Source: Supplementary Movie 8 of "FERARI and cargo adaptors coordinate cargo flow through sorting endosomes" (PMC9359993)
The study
The authors film small vesicles and sorting endosomes in intestinal cells of living, immobilised young adult C. elegans (and, in other movies, in cultured human cells), and test the role of FERARI, a tethering complex whose members include EHD1 (worm RME-1).

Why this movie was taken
It follows Hrs (HGRS-1), an ESCRT-0 cargo sorter used as an early endosome marker. Green is GFP-Hrs; red is mCherry-SNX1, marking the SNX1 sorting compartment; overlap looks yellow or orange. The description lists two clips from mock (control) worms and two from ehd1(RNAi) worms, each repeated three times; they appear to play one after another, probably mock first, but the visible frames carry no labels. Arrows were added by the authors to mark events of interest. Each clip is a small crop (about 70 x 70 pixels) of a single Airyscan confocal plane, with contrast raised so faint vesicles show; worm movies were taken at about 1 frame per second. No clock or scale bar is visible.

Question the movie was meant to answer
How do Hrs-positive vesicles behave near SNX1 compartments, and does this differ when EHD1 is knocked down?

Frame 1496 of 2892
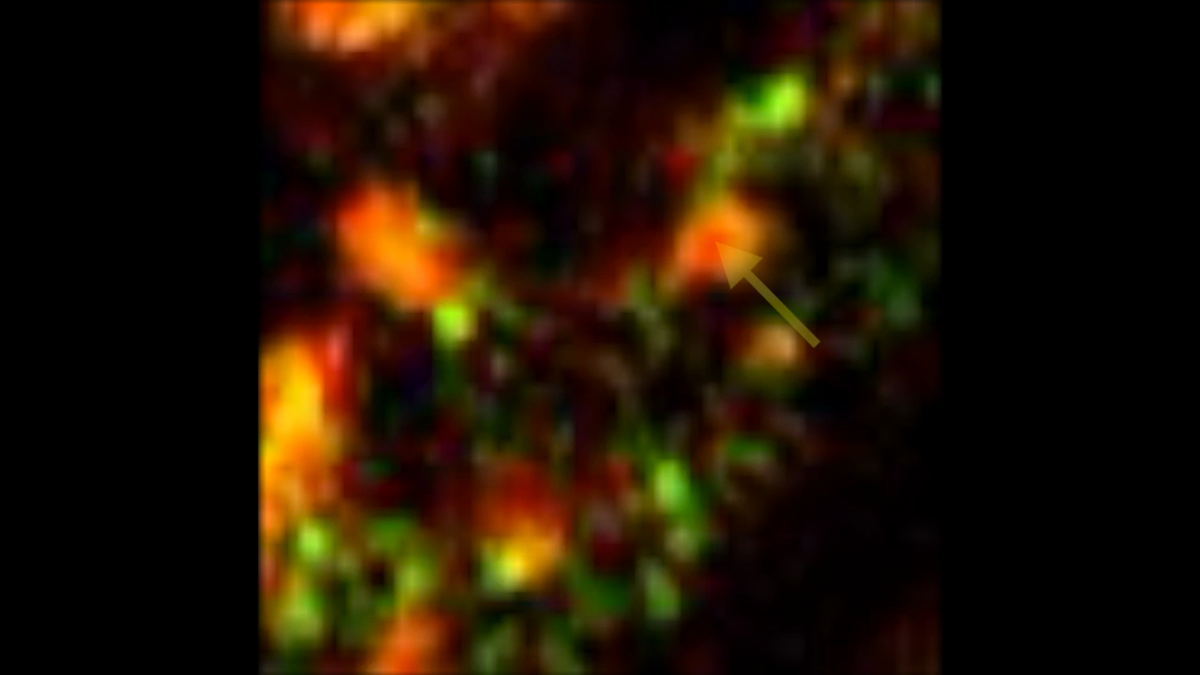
Intestinal cells of the worm sort internalised cargo through early endosomes that carry two opposing machineries. Hrs, the first ESCRT component, binds PI3P and holds ubiquitinated cargo for degradation, while SNX1 binds and curves membrane where cargo is retrieved or recycled. In other work, the two occupy separate domains of the same endosome [PMC9642905], and FERARI tethers small vesicles to SNX1 compartments, with its EHD1 subunit, a membrane-remodelling ATPase, thought to help vesicles detach. The experiment asks whether Hrs vesicles meet SNX1 compartments in the same way, and whether losing EHD1 changes that contact.

This cell is a control: the card just before it reads "mock 2". In the first control clip, an Hrs vesicle crossed from one SNX1 compartment to another and stayed for roughly 35 s before a dimmer Hrs spot appeared outside it.

Here the SNX1 compartments are large and few, and most also carry Hrs in differing proportions, consistent with mixed or maturing endosomes. Many smaller structures are rich in Hrs with little SNX1. One sits against the end of an elongated SNX1 compartment; another lies near the compartment the authors' arrow marks, with a fainter Hrs-positive strand between them that may be a tubule or a row of unresolved vesicles. The marked compartment is SNX1-dominated with some Hrs overlap. One optical plane cannot separate docking, fusion, budding or chance proximity.

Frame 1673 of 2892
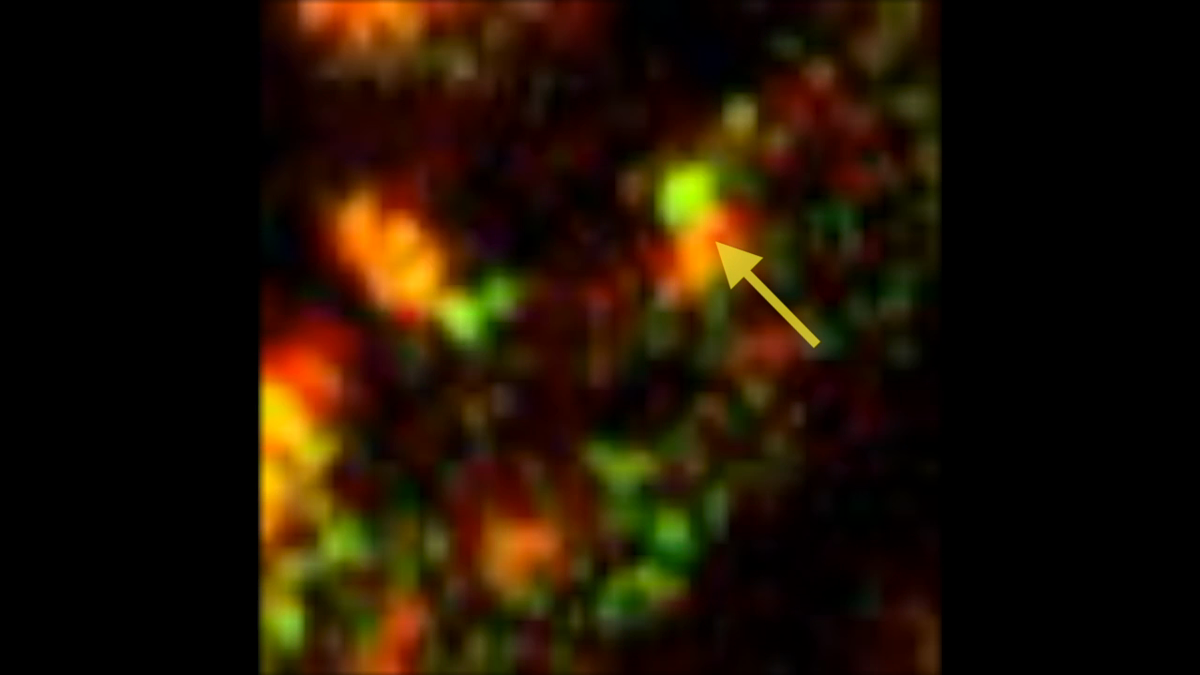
In this control cell, one Hrs endosome visits two SNX1 compartments in turn and leaves each as a compact vesicle, the pattern of serial kiss-and-run. The vesicle seen beyond the marked compartment moves in and abuts its rim for about 5 s, at roughly one image per second. It then separates by a dark gap and crosses to the near end of the elongated compartment, which the authors' arrow now marks. The faint strand goes once the vesicle has moved in, arguing against a stable tubule.

At the second compartment the vesicle joins a small Hrs spot that was already there, so the bright pair at that end is the arriving vesicle beside resident Hrs. The contact lasts about 8 s. Midway the Hrs dims and spreads along the underside for about 2 s before condensing again, perhaps brief fusion or a shift out of the plane, so the vesicle's identity through that step is probable, not certain. It then hangs below the compartment by a faint Hrs link, comes free and moves deeper into the cytoplasm. A small Hrs spot with some SNX1 overlap stays at the contact site, as a lasting Hrs domain would.

The first contact then returns because the clip replays, so it is not a second docking.

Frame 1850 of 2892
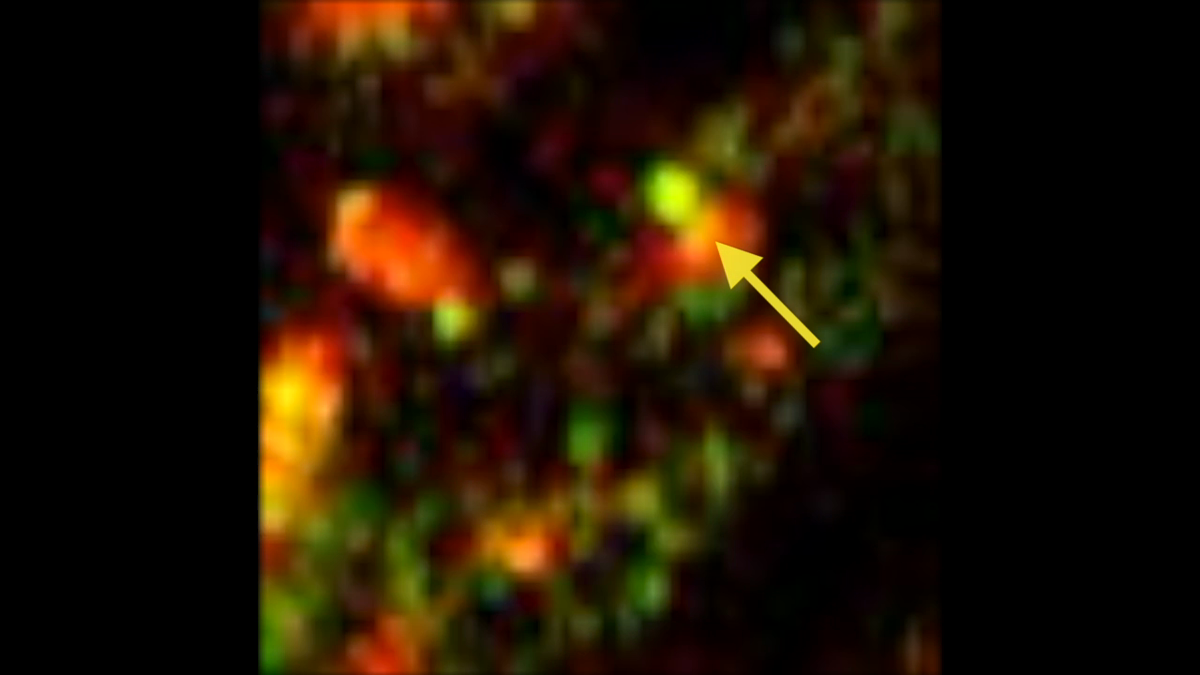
The Hrs vesicle at the first SNX1 compartment leaves as an intact endosome after a brief contact, closer to kiss-and-run than to merger. After abutting the rim, it sits clear of it with a dark gap, still compact and strongly Hrs-positive, while the SNX1 compartment stays in place. Full fusion is therefore unlikely for this vesicle, though a single plane cannot show whether the membranes briefly joined.

The Hrs that then swells at the end of the elongated compartment is this vesicle arriving, not membrane budding from it: it crosses the gap in about 2 s. A small Hrs spot occupies that end before the vesicle arrives and again after it leaves, so the end probably holds a lasting Hrs domain that could favour docking. Two bright Hrs vesicles deeper in the cytoplasm are not the departing material, since at least one is already bright while the visiting vesicle is still in contact; the visitor leaves along its own path nearer the mixed SNX1 compartment at the crop's edge.

This is the same recording replayed, so it adds no new docking. It shows that release happens in a control cell, where EHD1 is present, but not that release needs EHD1.

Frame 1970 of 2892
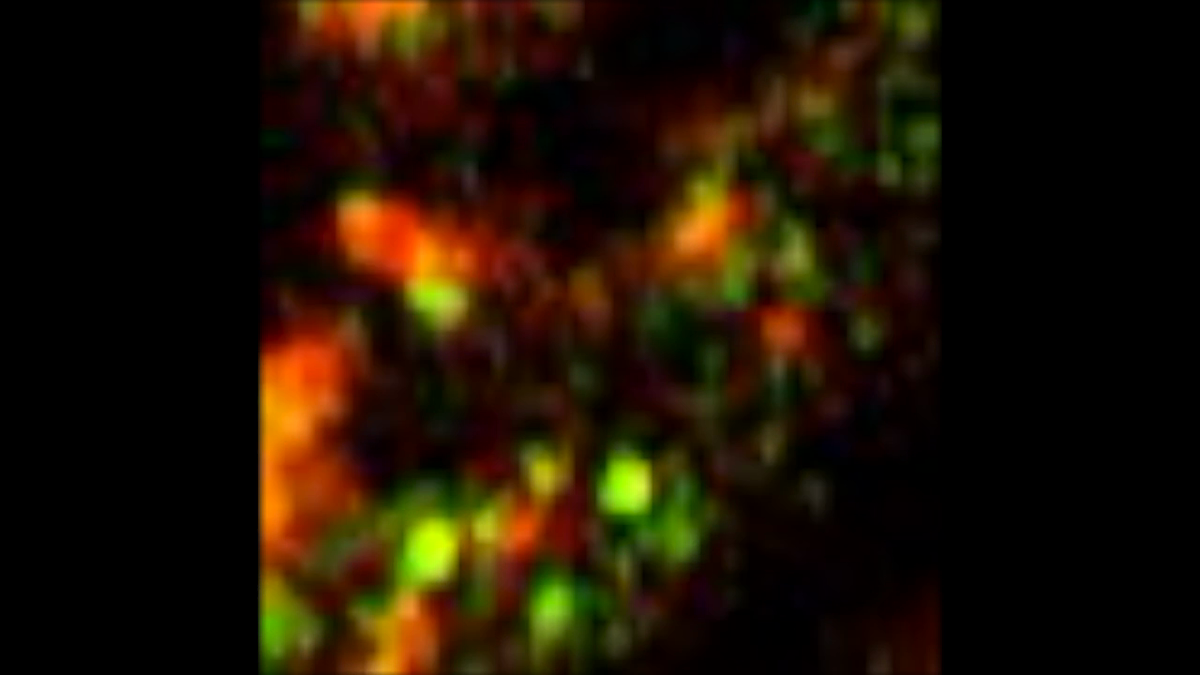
One Hrs endosome visits two SNX1 compartments in succession, staying compact after each contact, as expected for serial kiss-and-run. After abutting the first compartment, the vesicle sits free in the gap, then meets the near end of the elongated compartment. It shifts along the underside, where its Hrs signal briefly weakens, then brightens again and hangs below by a faint Hrs-positive link. The link could be a neck under tension before fission, or simply a vesicle close to the Hrs spot that stays on the compartment.

Once the link is gone the vesicle waits for about 2 s beside the compartment, then probably travels deeper into the cytoplasm at about two vesicle diameters per second, first as a streak and then as a round spot. The abrupt change from near rest to fast, directed travel suggests motor-driven movement along the cytoskeleton, which is not resolved here. The small Hrs spot left on the compartment was there before the visit, so it is better read as a retained domain than as cargo newly delivered.

This is another replay, so it adds tracking detail, not a new event. Release here happens with EHD1 present, but one vesicle cannot show that it depends on EHD1.

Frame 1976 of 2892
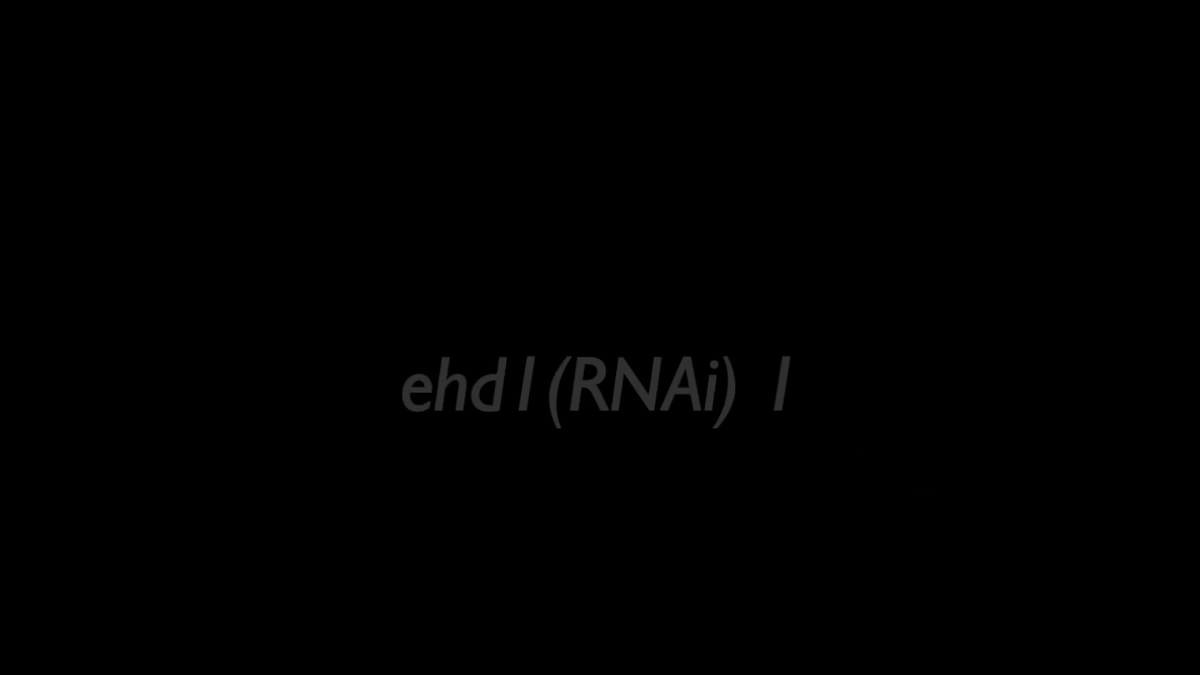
The film now moves to worms depleted of EHD1: a title card reads "ehd1(RNAi) 1", and no cell is in view. The clip just ended was the second control, so the brief contacts and intact departures of its Hrs vesicle took place with EHD1 present.

In other work, EHD-family ATPases assemble on membrane tubes and cut them as they hydrolyse ATP [PMC6281616]. If Hrs vesicles need EHD1 to leave SNX1 compartments, they should now dwell longer, stay tethered or draw out links that fail to break. If EHD1 matters mainly as part of the FERARI tether, they should instead be held poorly and leave sooner. If their release uses other machinery, or they only dock without fusing, contacts should look like control. RNAi may leave some EHD1 behind, and these will be different cells, so dwell and release across several contacts will say more than any single vesicle.

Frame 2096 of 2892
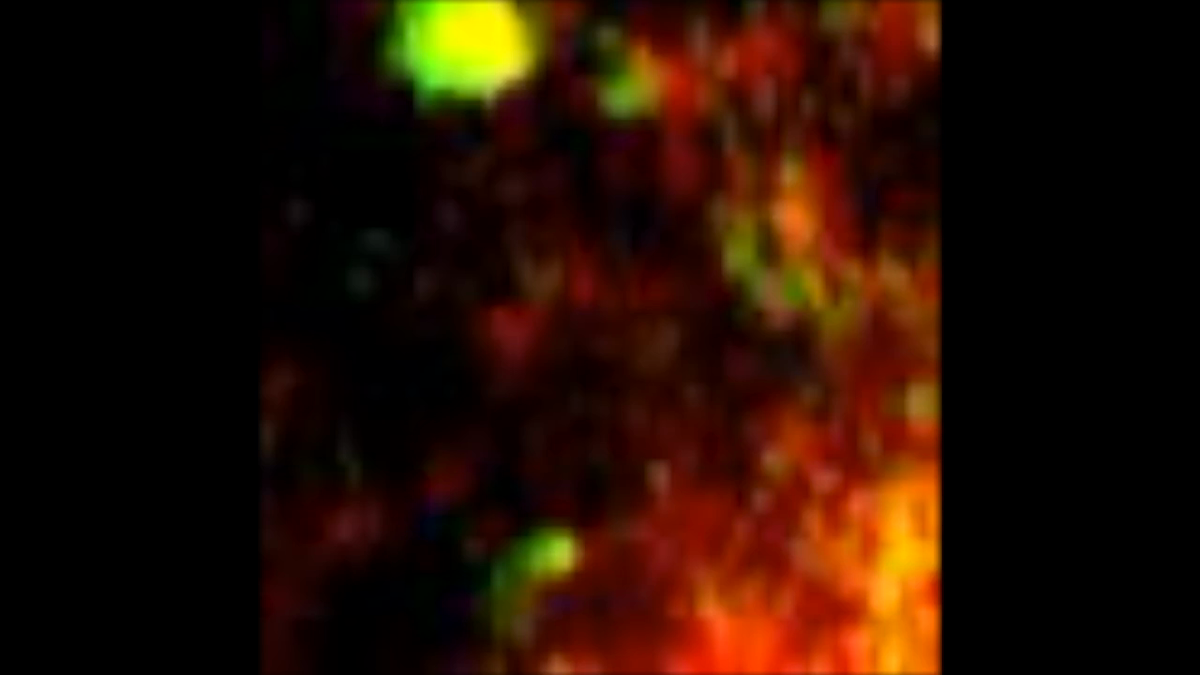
In a worm depleted of EHD1, the intestinal cell still builds endosomes that carry Hrs and SNX1 together, so knockdown has not stopped either coat from reaching membranes. One large rounded endosome has both markers, with Hrs extending further along one side. That could be a degradative domain beside the retrieval domain, or an Hrs vesicle held against the compartment and not resolved from it. In the opposite corner of the crop lies the most extensive signal, an SNX1-rich mass with much Hrs overlap, either a very large compartment or several packed together.

A smaller Hrs-rich structure has a compact head and a faint curved tail, and another Hrs spot abuts a weak SNX1 patch. The tail could be a tubule that has not been cut, as expected if EHD1 is needed for scission, but a moving vesicle or a row of vesicles would look the same. The hazy SNX1 signal between these structures may be out-of-focus membrane or the raised contrast, so I would not read it as SNX1 redistribution. With only one view of this cell so far, neither dwell time nor release can be judged.

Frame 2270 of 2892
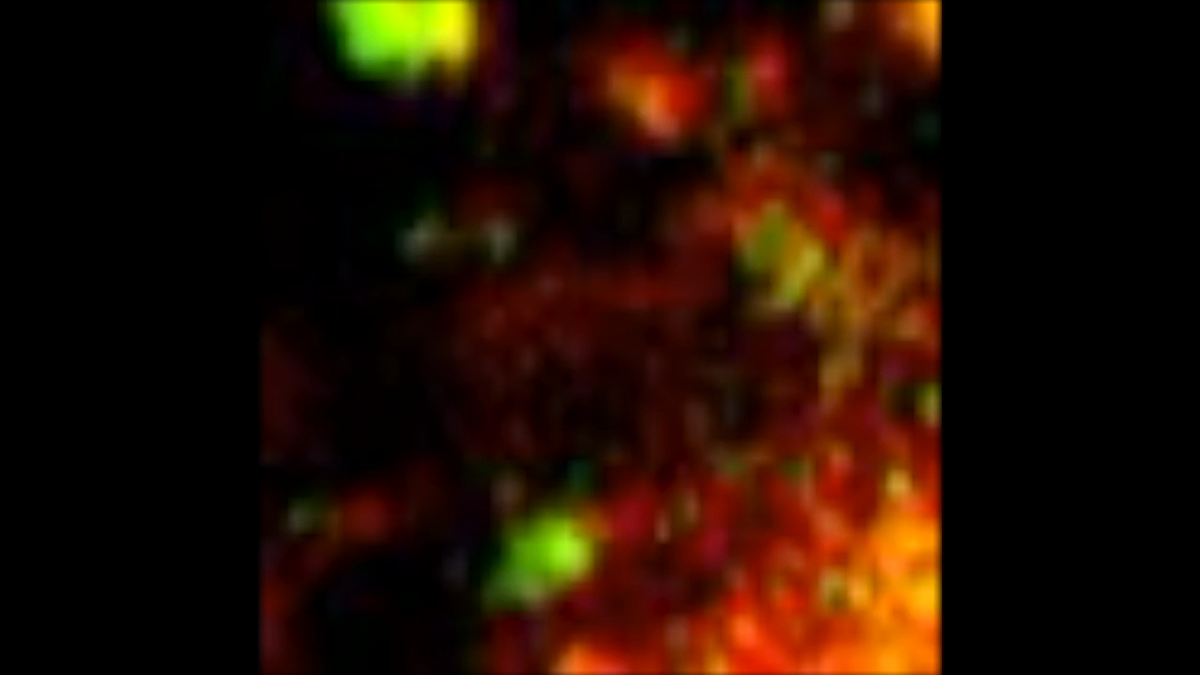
In this EHD1-depleted worm, an Hrs endosome pairs briefly with SNX1 membrane and then leaves as a compact vesicle. Where the authors' arrow points, a bright endosome carrying both markers appears within about 1 s; for the next moments Hrs and SNX1 lie side by side, then overlap again. After about 5 s the SNX1 signal drops out and a round Hrs vesicle moves away toward the large SNX1-rich mass, becoming dimmer. A small SNX1 spot shows near the contact site afterwards, possibly membrane left behind. Departure by movement therefore fits better than Hrs simply dissociating, though an endosome shedding its SNX1 coat as it moves would look much the same.

Another Hrs vesicle abuts an SNX1 patch near the large rounded endosome, cannot be told apart from it for about 5 s, and then one is seen again at its edge for about 10 s before a gap opens. It may be tethered or may have been replaced by another vesicle. The tailed Hrs structure changes from broad to patchy to elongated, which weakens my uncut-tubule reading.

The cell then returns to its first arrangement because the clip replays. The marked contact is short and ends in release, with no sign of a vesicle stuck to its partner.

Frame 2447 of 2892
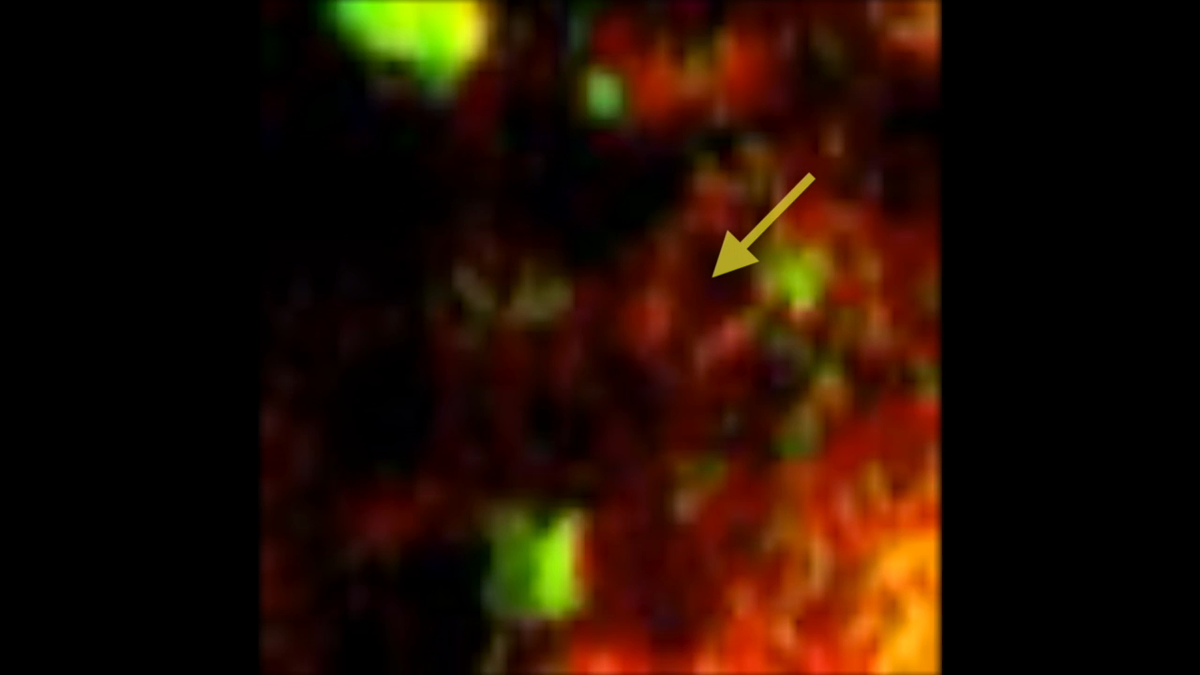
The EHD1-depleted cell lets an Hrs endosome associate only briefly with SNX1 membrane at the marked site. A compact endosome carrying both markers appears below the arrow, where only faint Hrs spots and weak SNX1 patches had been, and keeps both for about 5 s. The SNX1 signal then falls away while a round Hrs vesicle remains and moves steadily off, ending as a pair of Hrs-rich spots nearer the SNX1-rich mass. One spot of the pair travels on and the other lingers, so the vesicle may have divided or met a neighbour. An SNX1 spot near the contact site later fits membrane left behind, though it could be another compartment entering the plane.

The Hrs vesicle next to the SNX1 patch near the large rounded endosome behaves differently, but less continuously than a fixed tether would predict. It is lost against the patch for several seconds, reappears at the edge, stretches against it and finally sits slightly apart. Tethering with brief merger, or two vesicles visiting in turn, would both fit.

The cell then repeats earlier arrangements exactly, so this is a replay, not independent evidence. Residual EHD1 or another release route could explain the departure, and a weaker tether could explain why the contact is short.

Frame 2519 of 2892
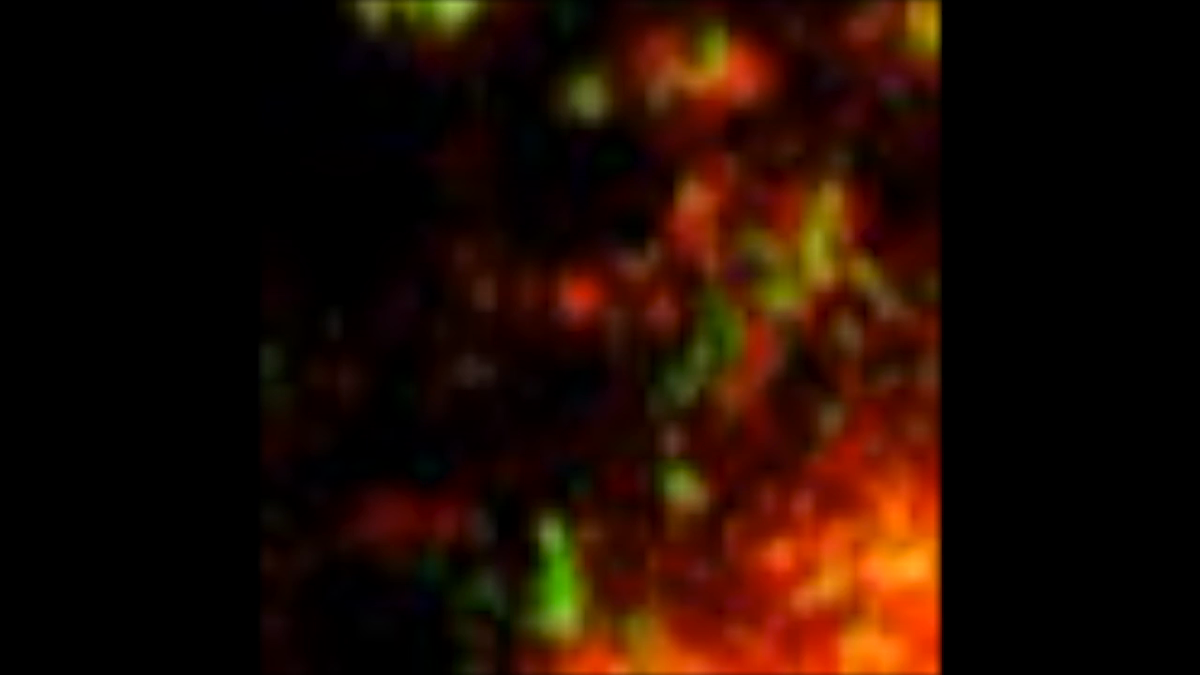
Even with EHD1 depleted, the Hrs endosome at the marked site leaves its SNX1 partner as a moving vesicle. Faint Hrs spots give way to one bright spot in which Hrs and SNX1 overlap; the two signals then lie side by side and overlap again, as docking with changing closeness, or brief fusion, would look. About 5 s after it appears, the spot loses most of its SNX1 and a round Hrs vesicle slides away from the large rounded endosome toward the SNX1-rich mass, ending as a small Hrs-rich pair and then fainter, scattered Hrs. Its steps are small and in a constant direction, so departure is better supported than an unrelated pair entering the plane. A small SNX1 spot appears near the contact site afterwards, possibly membrane left behind.

The Hrs vesicle at the other SNX1 patch first stretches toward it, then rounds up with a gap between them. That fits a contact letting go after about 10 s as well as it fits tethering.

This is the same recording replayed. Release despite knockdown suggests residual EHD1 or an EHD1-independent route for Hrs vesicles.

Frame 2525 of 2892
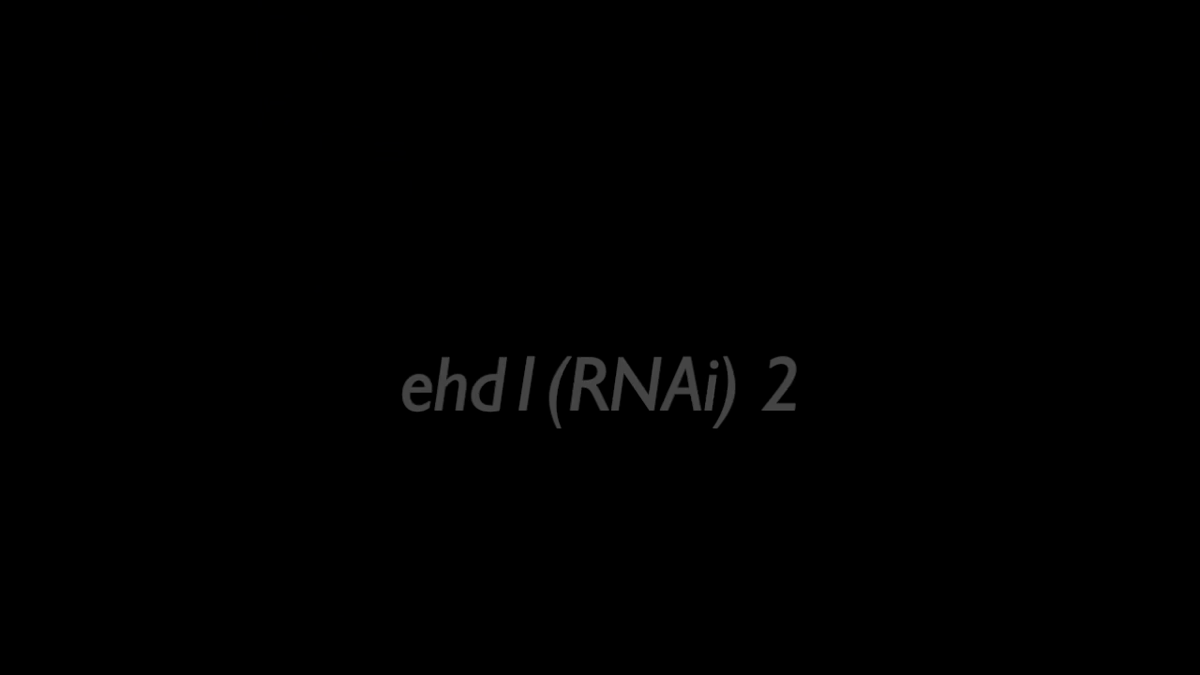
The movie now leaves the first EHD1-depleted cell for the second knockdown clip: the card reads "ehd1(RNAi) 2", and no cell is in view, so nothing new happens to the endosomes here. At the end of the first clip, a small SNX1 spot remained near the marked contact site without a bright Hrs partner. That fits the Hrs endosome having left, although it does not show that the two membranes had joined.

The second clip tests whether that apparent release was typical. If Hrs endosomes again meet SNX1 membrane and move off intact, an EHD1-independent route, or docking without fusion, becomes more likely. If they stay attached or trail uncut links, the first release may instead reflect residual EHD1 or variation between contacts. Neither clip shows how much EHD1 remains, and the authors chose both, so even agreement would leave the average dwell time unmeasured.

